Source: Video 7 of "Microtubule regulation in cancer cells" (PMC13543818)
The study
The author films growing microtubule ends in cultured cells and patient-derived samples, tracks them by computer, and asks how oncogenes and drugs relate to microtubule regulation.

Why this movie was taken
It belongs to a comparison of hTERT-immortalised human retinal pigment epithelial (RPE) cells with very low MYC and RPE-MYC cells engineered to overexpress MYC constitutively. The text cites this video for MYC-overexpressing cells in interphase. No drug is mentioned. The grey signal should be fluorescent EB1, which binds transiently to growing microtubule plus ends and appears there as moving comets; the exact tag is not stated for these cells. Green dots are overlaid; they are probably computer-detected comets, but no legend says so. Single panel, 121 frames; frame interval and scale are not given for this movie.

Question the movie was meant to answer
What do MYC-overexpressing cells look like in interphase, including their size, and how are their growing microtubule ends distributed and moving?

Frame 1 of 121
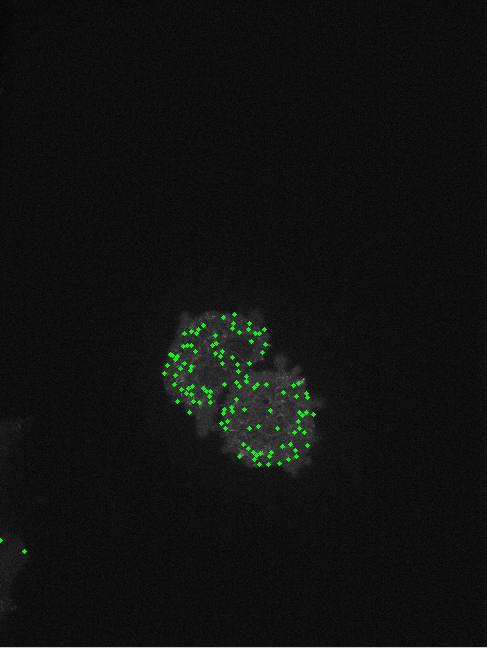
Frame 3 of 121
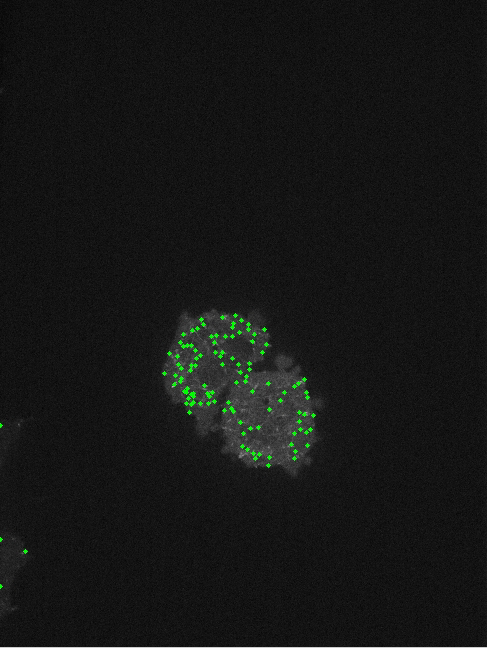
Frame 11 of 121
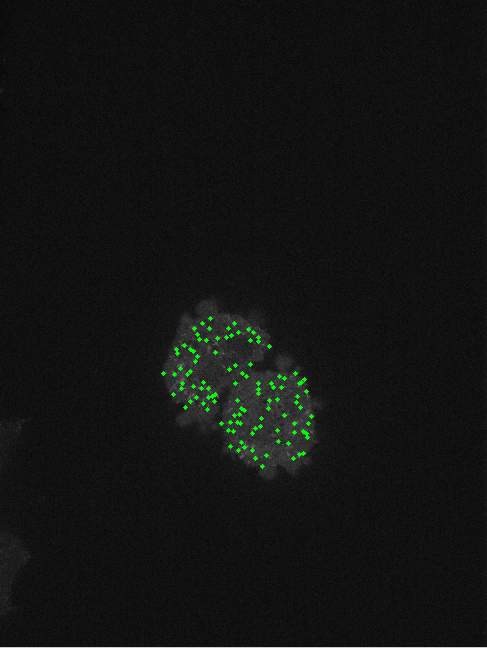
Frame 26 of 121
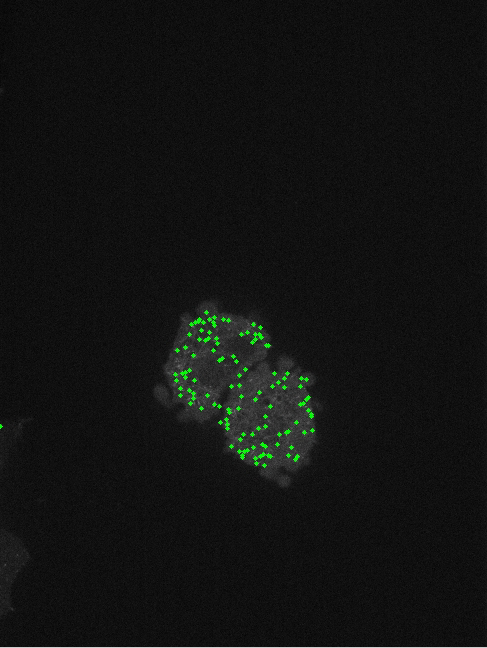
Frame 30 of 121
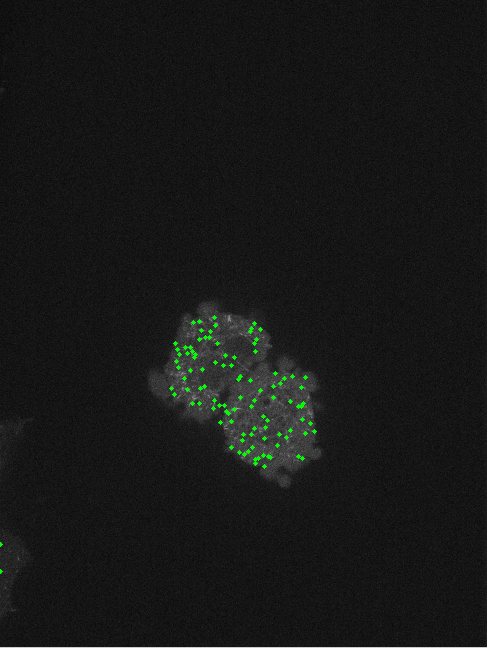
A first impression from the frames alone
Two fixed marginal EB1 spots disappear close to the time a bleb emerges beside them. On the outer flank, a detection holds the same extreme position in every sampled frame from 1 to 18, has shifted inward or been replaced by frame 21, and the flank bleb emerges nearby around frame 22. On the outer shoulder, another spot recurs at one place from frame 55 (earlier than the notes recorded) to 86-87, with gaps, and a small bleb appears on that shoulder around frame 87. The spots may mark places where microtubules, adhesion or cortex hold the membrane, so their loss would precede local detachment. Microtubule loss is known to activate RhoA contractility through GEF-H1. The order is suggestive only: there are two cases, the blebs form next to the spots rather than on them, and the lower cell's free-side bleb at frames 68-71 forms near a lasting spot that stays.

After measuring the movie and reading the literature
Edge spot losses do not foretell blebs
Fixed bright spots at the edge of a blebbing cell pair do not vanish before nearby membrane bulges more often than chance, and one of the two reported cases was only a computer mark dropping out while its spot stayed visible.

Tests against the claim first. If losing a fixed rim spot released the membrane, blebs should follow losses more often than chance. They do not: after the end of detection, 1 of 25 rim spots was followed by a bleb within 20 px and ten frames, against 3.14 expected; at 30 px it was 4 of 25 against 4.80. The same test found a planted relation easily. Using loss of the grey signal instead gave 2 of 19 against 2.59 at 20 px, and 6 of 19 against 3.83 at 30 px (p=0.15). That last number leans towards the claim but is not significant, and weak coupling remains possible.

The two reported cases differ. Both marks are real and fixed: the flank one in frames 1-14, not to 18, and the shoulder one in 56-63, 70-77 and 80-87. Blebs appear at frames 19-21 and 83-85, about 27 and 19 px away.

On the shoulder the reported order is wrong. The bright punctum is plainly visible without a mark in frames 64-69 and 78-79, and again at 88-90, after the bleb began. Its contrast there is at or above the 99th percentile of rim sites at the same depth; it then fades in stages. The mark dropped out, not the spot.

On the flank the mark does end before the bleb, as the first reader said. Whether the fluorescence also ended first cannot be told: the site stays fairly bright until frame 23, but neighbouring comets lie 4-9 px away in most of those frames. The bleb first appears as a disc separate from the cell body, so it probably entered the focal plane and started earlier (inference).

Across all rim spots, 10 of 21 sites were still bright just after their mark ended, but 7 of 24 were bright much later too, so passing comets explain part of that. The reverse order, bleb first, leans positive but is also not significant (7 of 25 against 4.34, p=0.12).

None of five other movies sampled has a blebbing interphase cell. The source passages cite this movie only for cell size; figure images and Tables S1 and S2 were not available. The nearest opened paper shows that cell-wide microtubule loss promotes blebbing.

Seen: fixed puncta, frequent blebs, and no link above chance, in one cell pair. Untested: what the puncta are and whether they hold the membrane. I judge the reported link a coincidence, with mark drop-out in one case.

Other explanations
1. Loss of an anchoring microtubule or adhesion lets membrane detach (reader; about 5%). For: flank mark ends 5-7 frames before its bleb; 6 of 19 grey losses followed by a bleb at 30 px against 3.83 expected (p=0.15); cell-wide microtubule loss promotes blebs. Against: shoulder order reversed; no significant excess in any window; blebs start 19-27 px away.
2. Bleb or edge movement removes the spot (about 10%). For: shoulder fades after bleb onset; mark ends lean this way, 5 of 25 against 2.86 (p=0.14) and 7 of 25 against 4.34 (p=0.12). Against: not significant, and grey losses lean less (3 of 19, p=0.42); the edge on the shoulder spot's line hardly moves (32.7-35.1 px).
3. Focus or plane effects (about 5%). The flank bleb first appears as a disc separate from the body, so it probably entered the plane and began earlier than seen.
4. Pure detector noise: rejected for the shoulder, where a grey punctum is visible.

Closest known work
Nearest opened: PMC4552846 (passages): microtubule depolymerisation is followed by blebs in Dictyostelium fragments, and nocodazole raises bleb frequency in leukocytes. Same: microtubule loss and blebs. Differs: cell-wide loss, not one marginal end.
PMC7339229 (passages): depolymerising drugs cause endothelial blebbing and FAK activation via GEF-H1/Rho/ROCK/MLC2; GEF-H1 knock-down inhibits blebbing. Differs: drug, whole cell.
PMC5532237 (passages): geometry predicts bleb sites in Dictyostelium. Differs: no microtubule role in the passages read.
PMC2808253 (abstract only): nocodazole-treated T cells often move by blebbing. Differs: whole cell.
Nothing found on one fixed marginal EB1 spot and a bleb. Left as new: only an unexplained long-lived rim punctum (1 clear case).

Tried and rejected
My first version said the grey signal outlasted the bleb start in both cases; the recheck shows this holds for the shoulder only, and the flank is now called unresolved. A first marker extraction gave no output and was replaced. Raw contrast is biased by the edge gradient, so it was re-scored against same-depth rim sites. Whole-expansion bleb centroids were replaced by onset positions. Grey-loss timing and the pre-bleb null, missing at first, were run; the grey-loss rule is crude (shoulder loss at 118 against about 107 by eye), and 6 of 25 spots could not be used. Backgrounds flicker (13-24) and were subtracted per frame or locally. Figure 2 could not be viewed.

